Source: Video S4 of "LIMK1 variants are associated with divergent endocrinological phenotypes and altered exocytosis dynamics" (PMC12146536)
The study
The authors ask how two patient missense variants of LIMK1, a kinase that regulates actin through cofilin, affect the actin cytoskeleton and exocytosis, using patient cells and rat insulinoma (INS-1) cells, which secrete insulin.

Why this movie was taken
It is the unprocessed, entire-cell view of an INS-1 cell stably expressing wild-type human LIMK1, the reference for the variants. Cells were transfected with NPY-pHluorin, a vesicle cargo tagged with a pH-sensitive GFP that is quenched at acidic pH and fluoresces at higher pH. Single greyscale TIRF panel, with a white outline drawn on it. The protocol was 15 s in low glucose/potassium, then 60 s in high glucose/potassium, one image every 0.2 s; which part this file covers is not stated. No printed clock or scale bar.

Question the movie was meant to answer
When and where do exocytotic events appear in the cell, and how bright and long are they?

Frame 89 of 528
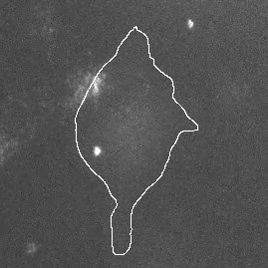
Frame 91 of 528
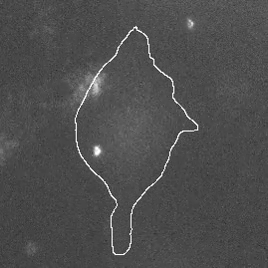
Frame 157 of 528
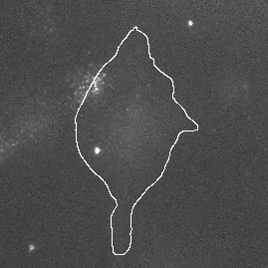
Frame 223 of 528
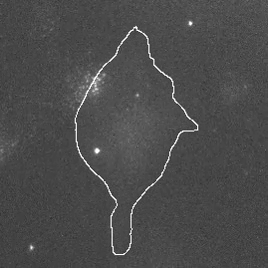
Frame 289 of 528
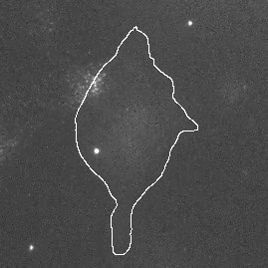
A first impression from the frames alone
A granule gives a dim, diffuse prelude of about 5 s before its probable fusion flash. Seen: the site glows weakly from about 5 s before the flash. At frame 196 it is a faint smudge that looks broader than the compact spot of frame 211. My notes record a jump from about 30% of peak to full brightness within 0.4 s, then about 1 s of signal and a near single-step loss. The two later flashes had no such prelude. Known: NPY-pHluorin brightens when a granule's lumen is neutralised, usually within a frame or so of pore opening. Inference: the broad-to-compact change could be a partly neutral granule approaching and docking, or a leaky lumen or flickering narrow pore before full opening. A staged release would be a separate fusion mode and matters for actin control by LIMK1.

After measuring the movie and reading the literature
One granule glows dimly for seconds before flashing
In one insulin-secreting cell, one of three clear granule flashes was preceded by about five seconds of rising dim glow at the same spot; the cause of the glow was not tested.

The decisive tests for the mechanism cannot be run here: the red cargo channel, a depth measure and a pore marker are absent. The count is also low: one of three clear flashes in this cell, and one of seven over the two raw movies with countable flashes.

What is seen is solid. At the site near the pointed corner, signal is faint from about frame 164, clear from frame 186, and rises through roughly 13, 18, 25 and 30% of peak. It jumps to full brightness over frames 210-211 and is nearly gone at 215. The clear prelude lasts 4.8 s. Its amplitude was 32 grey levels, against a spread of 3 over 300 random interior sites. The reported broad-to-compact change is not there: width is 1.3-1.6 pixels throughout. The centre holds to about 0.3-0.45 pixel, although the last prelude stage is slightly offset and narrower, which would suit a second source. Steps fit better than a quadratic or cubic, but an exponential ramp was not tried.

The field was defocused in frames 84-145 and one corner was still recovering, so the weakest foot may be affected. The site was dark in focus earlier, however, and the rise is fastest after focus had nearly settled. Video S1 is a processed close-up of the same recording and shows the same prelude, which argues against compression but adds no second case. Video S6 had no sustained prelude in four clear flashes, one of which had a faint foot under a second long. A nearby spot stayed dim for about 13 s and vanished without flashing, so a dim spot does not predict a flash.

The cause is inferred. An acidic granule quenches pHluorin, and published NPY-pHluorin granules in Ins1 cells brighten about ninefold when neutralised. The early glow fits an acidic granule arriving. About 30% is brighter than that predicts, unless depth or prior cargo loss differs, and suggests a partly neutral lumen behind a narrow pore or a leak. Movement along the optical axis and a second vesicle both remain open.

The passages read in the paper do not mention a prelude, but Video S1 shows it and the wild-type strip of Figure 4B has two dim frames before a similar flash, possibly this one. The nearest known result is restricted-pore flash exocytosis in INS-1 and human beta cells, with seconds of brightening before abrupt release. All that is left as new is a low, rising plateau before the main flash, in one event. Nothing here bears on LIMK1. Durations counted by eye could depend on whether such preludes are included.

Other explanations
1. Granule (acidic or partly neutral) approaching along the optical axis and docking, then fusing. FOR: gradual rise, early stages within the acid-granule limit. AGAINST: about 30% of peak exceeds about 11%. Not excluded, since z was not measured. About 30%.
2. Two vesicles or structures at one site. FOR: a nearby dim spot that never flashed; a 0.3 px offset and slight narrowing in the last prelude stage. AGAINST: centres agree within 0.3-0.45 px; both signals vanish together. About 20%.
3. Refocus after frames 84-145. FOR: one corner still recovering. AGAINST: site dark when in focus earlier; rise accelerates as focus settles; other sites flat. About 4% as the main cause.
4. Compression or display artefact. AGAINST: same rise in the separately processed S1. About 1%.
5. Broad smudge contracting to a spot: rejected by the fits.

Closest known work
- NEAREST: PMC6557626 (opened). K+-stimulated INS-1 and human beta cells; 'flash' events show a rise lasting up to several seconds before sudden cargo loss, read as lumen neutralisation through a restricted pore (about 40% of control events). Same: brightening before abrupt loss, over seconds. Left as new: only a low, rising plateau before the main flash, in one event, with pHluorin.
- PMC4474633 (opened): NPY-pHluorin in Ins1, about 9-fold ammonium brightening. No staged prelude in the passages read.
- PMC5661106 (opened): VAMP2-pHluorin in beta cells; full fusion against kiss-and-run. Membrane probe, slow decay rather than slow onset.
- PMC7930027 (abstract only): says pHluorin is too dim to show docking, which counts against plain docking.

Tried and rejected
- Contracting or laterally approaching spot: not supported by per-frame and averaged fits.
- Random-site noise: rejected with 300 sites.
- Refocus and repeated frames: rejected as main cause.
- S1 as an independent repeat: rejected, same recording.
- Repeat in S6: not found, 0 of 4.
- A general fusion mode, or any LIMK1 effect: dropped, since it rests on one event in one presumed wild-type cell.
- Searches for pre-fusion alkalinisation, two-step pHluorin onset and LIMK/cofilin pore control gave no direct match; limited openly licensed set.

